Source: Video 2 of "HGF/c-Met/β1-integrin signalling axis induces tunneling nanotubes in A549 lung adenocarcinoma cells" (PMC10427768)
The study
The authors treat cultured human A549 lung adenocarcinoma cells with hepatocyte growth factor (HGF) and study tunnelling nanotubes (TNTs), thin cytoplasmic extensions that connect cells over a distance. They test which receptors and signalling pathways affect TNTs, and examine what the TNTs contain and whether they carry cargo.

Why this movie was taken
It is part of the live imaging of organelles in TNT-connected cells. A549 cells were treated with HGF (100 ng/ml) for 24 h, then loaded with a red mitochondrial dye (cytopainter). It is a single panel, merging transmitted light (DIC, grey) with fluorescence (red, mitochondrial dye), from live confocal imaging. One frame per minute, 31 frames; the printed clock runs from 00:00:00 to 00:30:00 (30 min). Scale bar 20 µm. The caption refers to one TNT, but no label in the frames marks which thin process it is.

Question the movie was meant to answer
Does mitochondrial signal in or near the TNT change position over time, and if so, where and in which direction?

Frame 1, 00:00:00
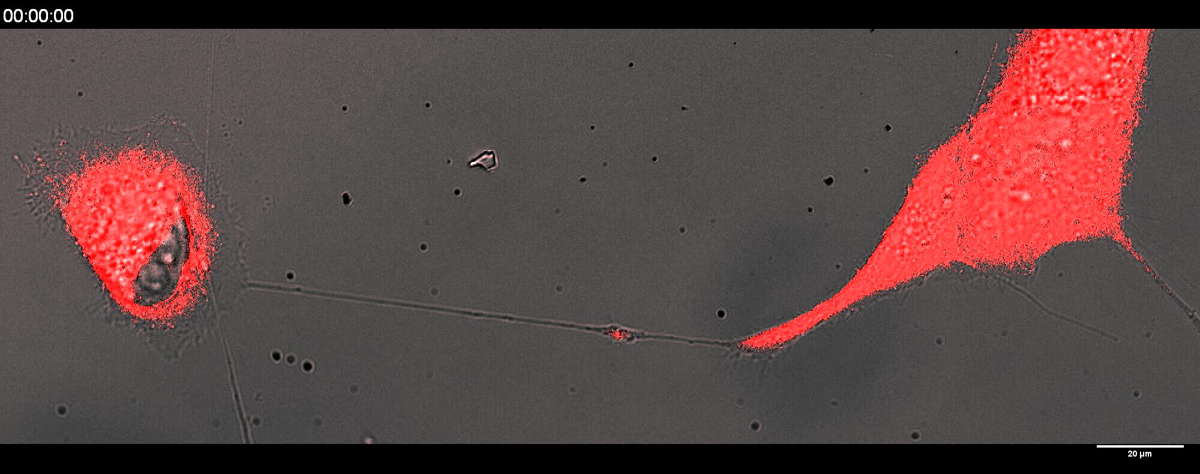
These A549 cells have had 24 h of HGF, the ligand of the MET receptor tyrosine kinase, and thin processes now span the gaps between them. In other work, TNTs are membrane tubes built around F-actin, and thicker ones also hold microtubules. Mitochondria can travel along these tracks on kinesin, dynein or myosin motors, sometimes into the neighbouring cell. The movie probes whether mitochondria move this way here.

The likeliest TNT runs nearly straight for about 110 µm, from the tapered arm of the right-hand cell mass to the thin margin of the solitary cell. A faint dye-poor seam suggests that the mass contains at least two abutting cells. The straightness fits a tube under tension, but the frame cannot show whether its lumen is open at both ends or whether it hangs free of the substrate.

Mitochondrial dye fills the cell bodies too densely to resolve single organelles, and it reaches the tip of the tapered arm. Most of the tube has no detectable signal, except at a small swelling roughly 27 µm beyond that tip. This swelling is probably membrane stretched around one or a few mitochondria. Its origin and direction cannot be read from one frame, so it is the cargo to follow.

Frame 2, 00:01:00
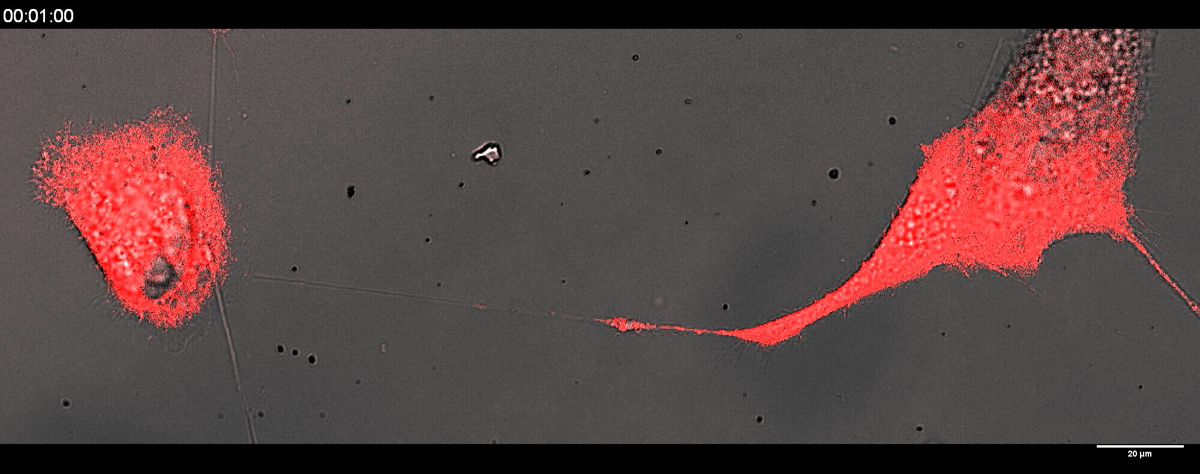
The tube segment between the tapered arm and the swelling now carries a nearly continuous thread of dye, but this is weak evidence that mitochondria have just entered it. Crossing roughly 27 µm in a minute is within reach of a fast motor, yet dye also appears at once in the right-hand process, in hair-thin protrusions and across the solitary cell's margin, while the upper cell mass loses signal. A shift of focal plane, probably toward the substrate, explains all of these together.

The earlier reading of a mostly dye-free tube therefore needs softening, because this segment probably already held dye out of focus. Dye in such fine protrusions also suggests some signal lies in cytoplasm or membrane rather than in mitochondria.

The swelling keeps its place once field drift is allowed for, so its cargo made no clear net movement. Faint specks beyond it, toward the solitary cell, could be small cargo, but their direction is unknown.

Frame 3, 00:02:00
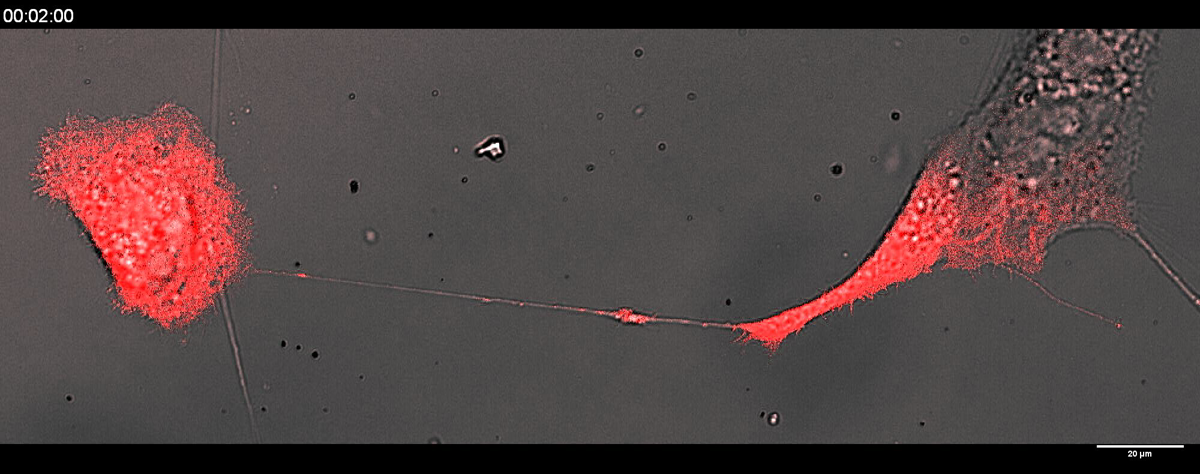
The two cells still share a tube that now holds scattered dye along most of its length, but this minute gives no clear evidence of mitochondrial transport. The cell mass loses much of its signal while the solitary cell's thin margin fills in, the granules change focus and fine filopodia sharpen around the arm tip. A further focal shift, probably toward the substrate, explains this better than sudden mitochondrial depolarisation.

The tube's far segment comes into view as the thread near the arm weakens, so the two ends probably lie at different depths. That would fit a tube partly suspended above the substrate, although a tilted dish could look the same.

The swelling, and a speck roughly 33 µm beyond it, stay within about a micrometre of their earlier places after drift correction, so their cargo is probably paused or tethered. Several smaller specks now show between these two. Another bead carries bright dye about 11 µm from the solitary cell. Transmitted light already showed a knot there at 00:00, less than a micrometre farther out, so the bead came into focus rather than arriving. The tube therefore holds a row of small dye-bearing bodies whose spacing can be followed.

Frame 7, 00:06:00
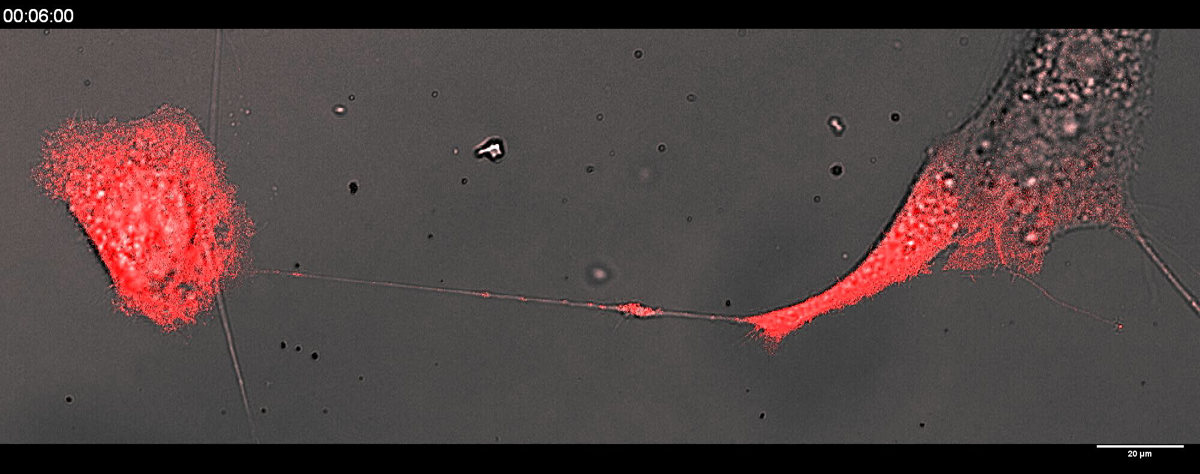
The cell mass shortens its tapered arm slightly and pulls the tube with it. Over four minutes the arm's junction with the tube draws back about 2.5 µm and shifts sideways, against a steady background. The tube stays nearly straight and pivots about its attachment to the solitary cell, with the sideways shift largest near the arm. That supports a taut tube, free of the substrate along much of its length. The pull is probably actomyosin contraction or weakened adhesion in the arm.

The swelling creeps about 1.5 µm toward the mass, in step with the retracting arm. Traction does not explain everything, because the tube's contents are moving apart. Two specks just behind the swelling advance about 2 µm toward the mass, slightly more than the swelling itself. The middle bead stays put, and the bead near the solitary cell creeps about 1 µm the other way, toward that cell. The tube membrane or its core is probably stretching or flowing toward both ends, although slow transport of separate cargoes could look the same.

Dye in the mass brightens and fades between minutes, probably through focus. No mitochondrial transfer into a cell is evident.

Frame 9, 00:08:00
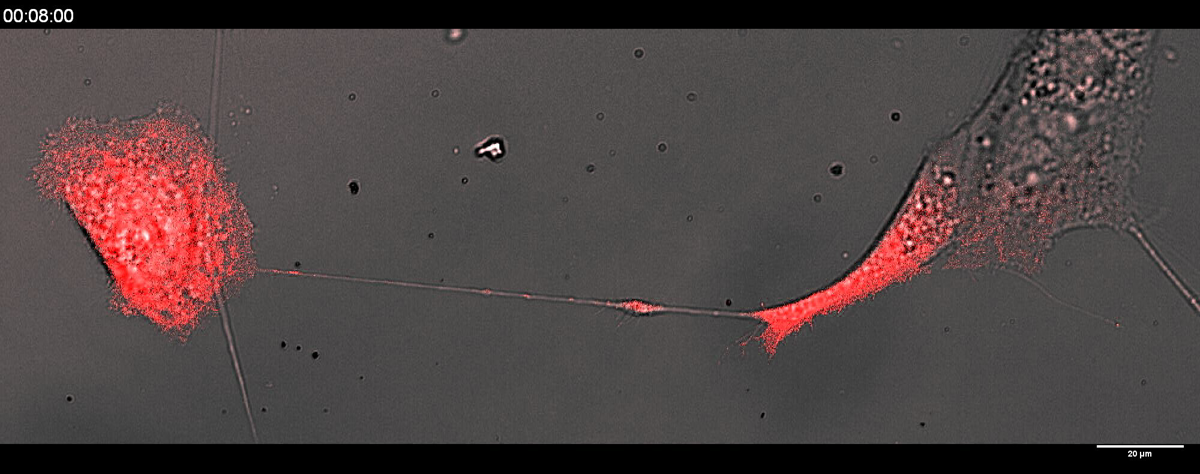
The cell mass keeps drawing back its arm, and the stretch of tube nearest the arm lengthens. The arm-tube junction retreats about 2 µm against a steady background, mostly in the second minute, while the swelling follows by only about 0.8 µm. A faint speck ahead of the swelling keeps its distance from it but falls behind the junction, so the added length probably comes from the narrowing arm tip being drawn out into tube.

Beside the junction, a dye-containing foot stays nearly in place and trails fine threads, probably retraction fibres on adhesions that release slowly. The tube again swings slightly sideways near the arm, as expected if it is taut and free of the substrate there.

Specks behind the swelling advance about 1-1.5 µm toward the mass and so gain on it, while the bead near the solitary cell moves about 0.6 µm toward that cell. The contents keep separating slowly and without fast runs, which fits a flow or stretch of the tube at least as well as motors. Dye fades across the mass and its thin lateral process while organelles there change appearance, so focus or bleaching explains the loss better than mitochondria leaving.

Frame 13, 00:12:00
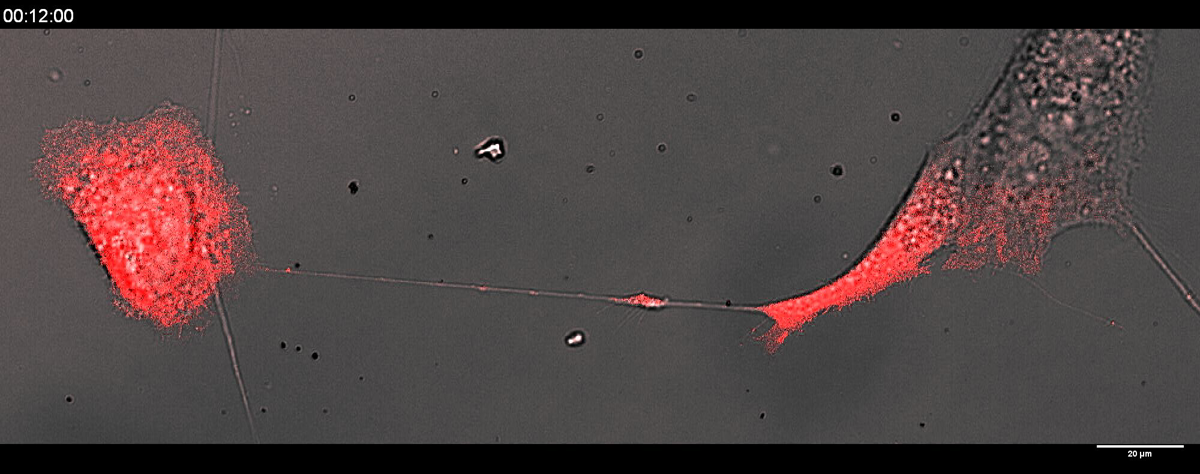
The TNT's contents keep moving apart, and a small dye-bearing speck now catches up with the swelling from behind. Over four minutes it advances roughly 3-4 µm toward the cell mass and reaches the swelling's rear, while the swelling itself creeps only about 1.3 µm. Two specks farther back move about 2.4 and 1.5 µm the same way, the middle bead holds its place, and the bead near the solitary cell moves about 1.5 µm toward that cell. A fainter spot ahead of that bead moves with it. Because the specks outpace both the swelling and the arm, pulling by the arm alone cannot carry them. Slow motor transport and flow of the tube's membrane or cortex both remain possible, with the bulky swelling perhaps slowing its own passage.

The mass draws its arm tip back about 1.6 µm, and the tube swings about 1.5 µm sideways near the arm while staying nearly straight.

The foot beside the junction narrows and loses dye, as expected if its adhesions are gradually giving way. Fine oblique threads also leave the swelling and lag behind as the tube shifts. If they are adhesive fibres, the tube has weak substrate contacts there and is not wholly suspended.

Dye dips and then returns along the mass's thin lower margin, so focus explains the earlier loss better than bleaching, which would not reverse.

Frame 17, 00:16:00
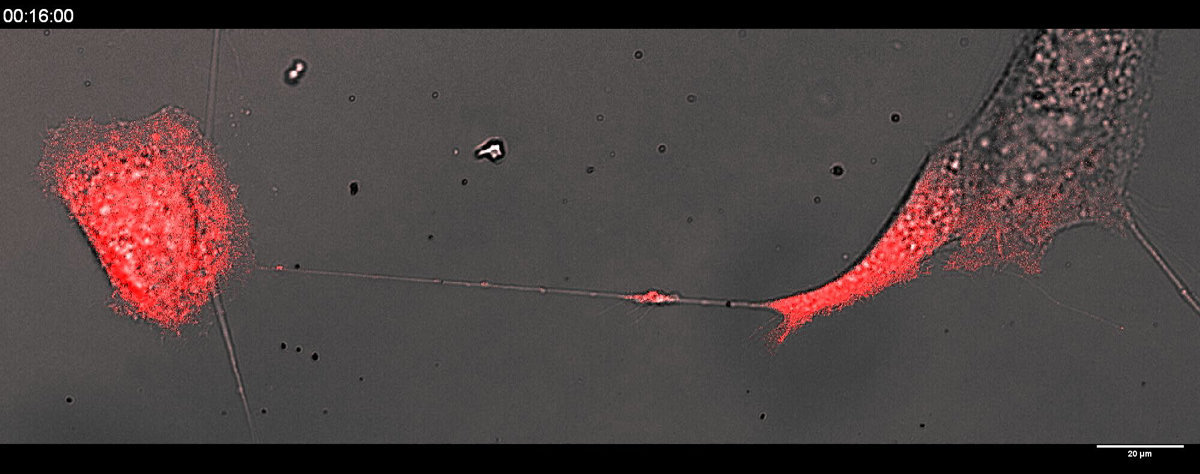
The tube carries its dye-bearing spots steadily toward opposite ends. The bead near the solitary cell moves about 2 µm toward that cell, continuing its earlier creep at roughly 0.5 µm per minute, and the fainter spot ahead of it probably merges with the cell's thin margin around 00:14-00:15. On the other side of the still middle bead, two specks advance about 2 and 3 µm toward the mass, and the one that caught the swelling now forms a dye tail along its rear. A tube pulled only by the arm would move every spot toward the mass, so the solitary cell must also be drawing in tube material, or cargo is moving by itself. The spots' identity as mitochondria is unproven.

The mass draws its arm back too. The arm-tube junction retreats about 2 µm, about half of it in the first minute, and the swelling moves about 2 µm the same way, gradually. The tube swings slightly sideways and stays straight, so traction still accounts for much of the swelling's own movement.

The foot beside the junction narrows further, consistent with failing adhesions. Dye in the mass dims and recovers, again pointing to focus. No large cargo is seen entering either cell body.

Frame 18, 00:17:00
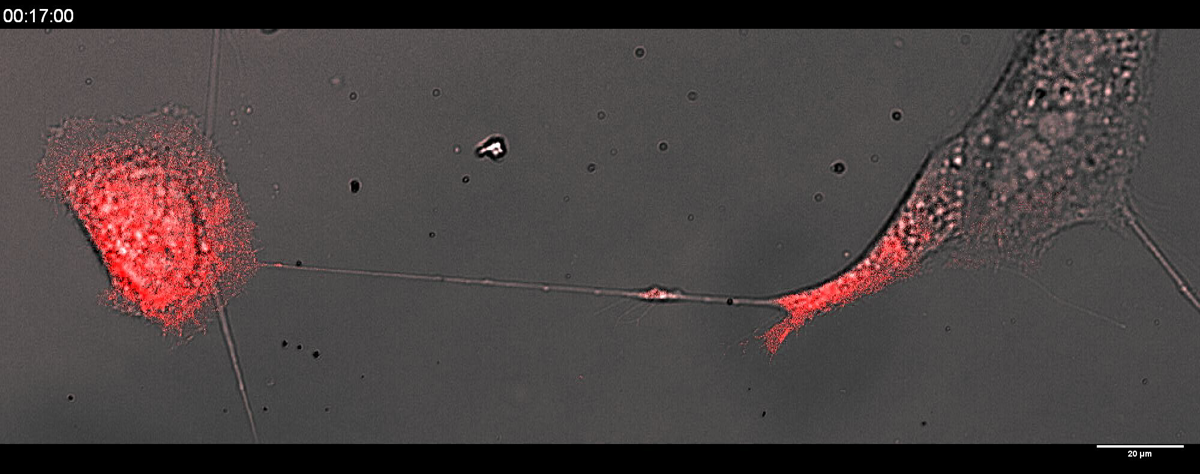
The TNT's slow outward drift continues, though a single minute is barely enough to show it. The two specks between the middle bead and the swelling advance about 0.8 µm toward the cell mass. The middle bead and the swelling's bulge stay within about half a micrometre of their places, while the swelling's dye tail shortens, perhaps by drawing in or by leaving focus. The bead near the solitary cell remains visible and shifts only about 0.3 µm toward that cell, so its creep has not reversed.

At the other end, the cell mass draws the arm-tube junction back by roughly 1 µm while the adhesive foot stays put, deepening the notch between them. The foot now looks longer and more finger-like than its earlier narrowing suggested, so its adhesions are still holding, although some of this could be focus.

Dye fades together in the mass's thin lower margin, the upper arm, the swelling and the solitary cell, and vesicles in the arm change contrast. Such a simultaneous change fits another focal shift, not mitochondria moving out through the tube.

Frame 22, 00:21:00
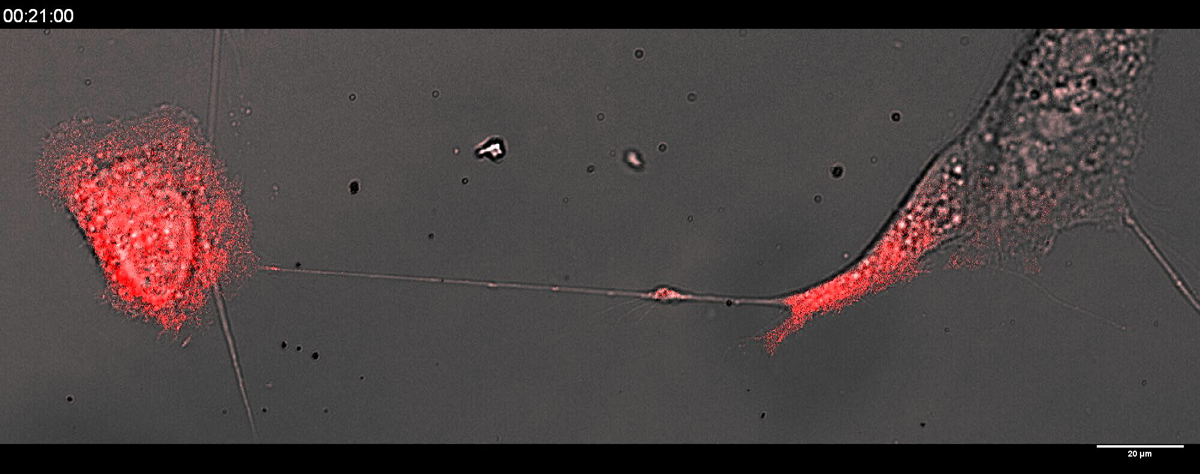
The cell mass resumes drawing in its arm, and the TNT is towed with it, but traction on the whole tube cannot explain all the movement. The arm-tube junction retreats about 1.5 µm against steady background marks, while the swelling moves about 2.5 µm the same way, mostly after 00:18, and so begins to gain on it. The specks behind the swelling advance about 2 and 3 µm, and the middle bead, which had hardly moved before, shifts about 1 µm toward the mass. The bead near the solitary cell goes the opposite way, about 1 µm toward that cell. Something at both ends is therefore taking in tube contents, whether through flowing cortex and membrane or through motors on separate cargoes.

The tube hardly swings sideways in these minutes, so its line between the two attachments is steady.

The swelling looks rounder, perhaps as its contents or membrane relax, though focus could contribute. The adhesive foot still holds. Dye in the mass peaks near 00:19 and then falls, so it again reports focus, not mitochondrial transfer.

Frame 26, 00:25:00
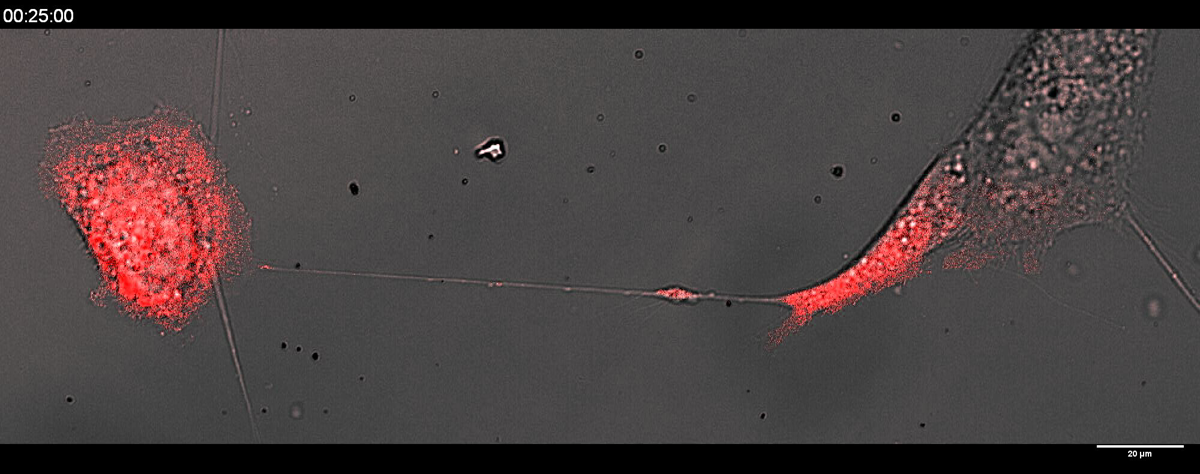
The swelling now moves along the TNT toward the cell mass without the arm retreating, so it advances independently of the junction. Against steady background marks it travels about 2.5 µm while the arm-tube junction holds its place, and the gap between them shortens. Two specks behind it move about 3 and 3.7 µm the same way. The bead near the solitary cell moves almost 2 µm toward that cell. The middle bead comes apart into two, as one part stays and the dye-bearing part shifts about 2 µm toward the mass. Both streams therefore continue while the arm is still, which weakens arm retraction as their common cause.

At under 1 µm per minute, these spots are slower than the average of about 1.7 µm per minute reported for mitochondria in lymphoma-cell TNTs, which also stop often [PMC11011538]. Slow transport is possible, but so is reeling in of tube membrane and cytoskeleton past a fixed junction. The swelling also lengthens along the tube, perhaps as its contents spread or tension draws it out.

The adhesive foot loses dye but keeps its outline in transmitted light, so it probably still holds. Dye in the arm and thin lower margin rises to about 00:24 then dips as vesicles change contrast, again fitting focus. Neither the swelling nor the far bead has reached a cell.

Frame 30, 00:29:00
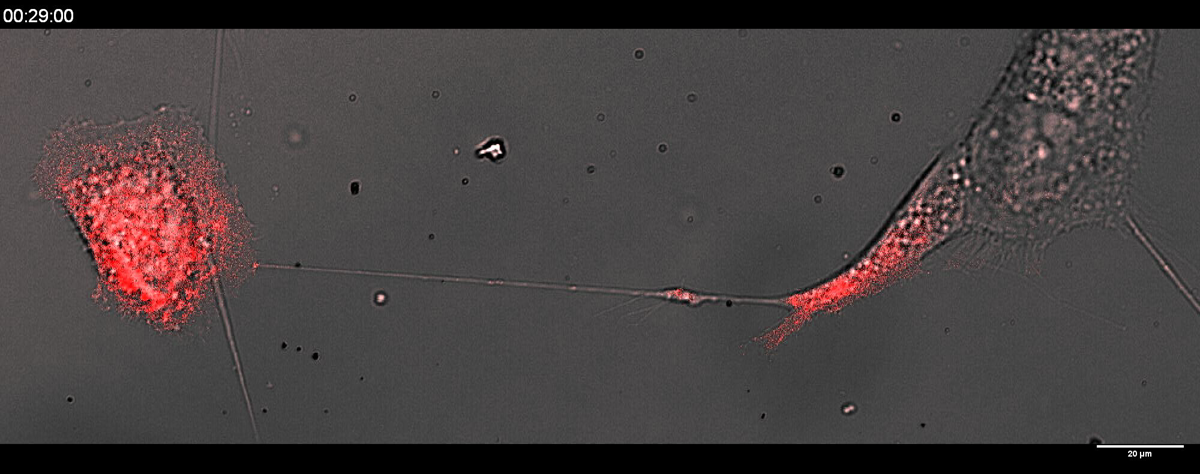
The TNT delivers the bead near the solitary cell to that cell's thin margin. Against steady background debris it moves about 2.5 µm that way, spread over the four minutes, while the margin barely moves, so the cell has not simply spread out to meet it. Entry is not seen, and the bead could be a membrane fold drawn in by the cell rather than a mitochondrion.

The swelling advances about 1.4 µm toward the cell mass, nearly all by 00:27, and the arm-tube junction retreats about 0.7 µm, so traction can explain only part of this step. The specks behind it advance about 1.5-2 µm and then nearly stop, as the swelling does. The two parts of the middle bead hold within a micrometre. Movement toward the mass is therefore slowing while movement toward the solitary cell goes on, which suggests that the two ends are driven separately, by local flow or by motors.

The adhesive foot is again long and dye-filled, so its earlier fading was probably focus, not a failing hold. Fine fibres sharpen beside the swelling and below the mass as dye dims in both cells' margins, again fitting focus.

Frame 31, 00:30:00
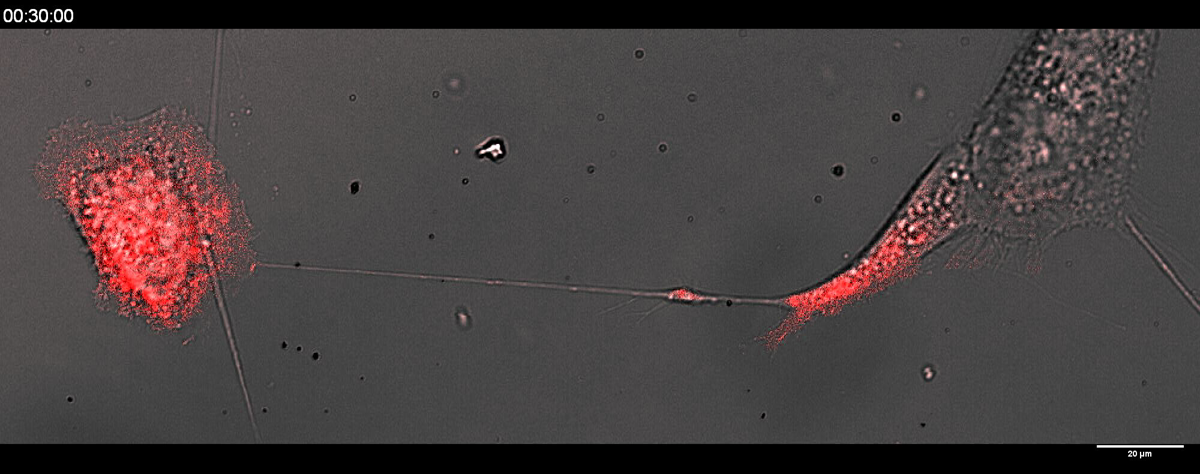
The TNT ends the recording with one of its beads at the edge of the solitary cell. In this last minute the bead shifts another 0.5 µm or so, lengthens across the tube's line and lies slightly off it, just within the cell's thin margin. It may be passing from tube to cell, but one focal plane cannot show whether it is inside the cytoplasm. The swelling, the arm-tube junction and the adhesive foot hold their places to within about half a micrometre. Vesicles in both cells change contrast as dye shifts between the solitary cell's body and margin and reappears in threads below the mass, again probably focus.

Over 30 min the bead has travelled about 12 µm to this cell and the swelling about 13 µm toward the mass, with the middle bead nearly still between them. The swelling sits about 24 µm from the junction, compared with 26-29 µm at the start, so arm retraction matches most of its travel. It cannot match the bead's opposite course, nor the specks that overtook the swelling from behind. The tube's span has grown by about 11 µm, so it has probably stretched or gained membrane. Slow opposite flow and motors both remain possible. No mitochondrion is seen reaching a cell body.

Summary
A549 cells exposed to HGF for 24 h stay joined by one likely TNT, a nearly straight process from the tapered arm of a cell mass to a solitary cell. In other work, such tubes contain F-actin, sometimes with microtubules, and can carry mitochondria on motors. Here the mass pulls its arm back, probably by actomyosin contraction. The arm-tube junction retreats about 11 µm by 00:21, then nearly stops. The tube swings sideways but stays straight, as a taut process would, and its span grows by about 11 µm.

The tube holds a row of dye-bearing spots that drift apart throughout. A large swelling moves about 13 µm toward the mass, at first with the junction, then gaining on it by about 4 µm after 00:21. Smaller specks behind it move the same way at 0.4-0.7 µm per minute, and two reach its rear by about 00:16. The bead nearest the solitary cell travels about 12 µm the other way at a similar pace, reaching that cell's margin by 00:29-00:30. A fainter spot ahead of it is lost at the margin around 00:14-00:15. The middle bead hardly moves until about 00:17, then separates into two parts. Large, partly reversible changes of dye in the cell bodies mostly follow focus.

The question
Yes, dye-bearing spots in the TNT change position, and they go in both directions: the swelling and its followers toward the cell mass, the far bead and its leader toward the solitary cell (compare 00:06, 00:16, 00:21 and 00:30). Arm retraction explains much of the swelling's travel, but not its advance after 00:21, the specks that overtake it, or any movement toward the solitary cell. Stretching between fixed ends would not keep the far bead moving right up to a still margin. Whether the spots are mitochondria, and whether motors move them, remains open. The far bead ends at the cell's edge; passage into a cell body is not seen.

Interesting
First, the spots creep at about 0.4-0.7 µm per minute with few pauses. A vesicle in the companion movie of another HGF-treated A549 TNT moves at about 1.4 µm per minute. Mitochondria in lymphoma-cell TNTs average about 1.7 µm per minute and stop often [PMC11011538], and actin flows at about 2.5 µm per minute in HeLa protrusions [PMC2518865]. The drift here is slower than all three, so neither motors nor ordinary actin flow is an obvious match. Confidence in the speeds is high, in the cause low. Labelled actin, bleached marks, and myosin or microtubule inhibitors would test this.

Second, the spots separate around a still point near the middle bead, yet those behind the swelling catch up with it. Tube membrane or cortex may be taken in at both cells and replaced or stretched mid-tube, with the bulky swelling lagging, or cargo may slide. I am confident of the pattern, not the cause. A membrane dye with bleached stripes, plus laser cutting to measure recoil, would separate these.

Third, fine oblique threads trail behind the swelling as it advances, and the arm's adhesive foot stays while the junction retreats. The tube may touch the substrate and partly derive from retracting cell edge. Confidence is moderate. Z-stacks with a paxillin reporter, and imaging from first HGF addition, would test it.

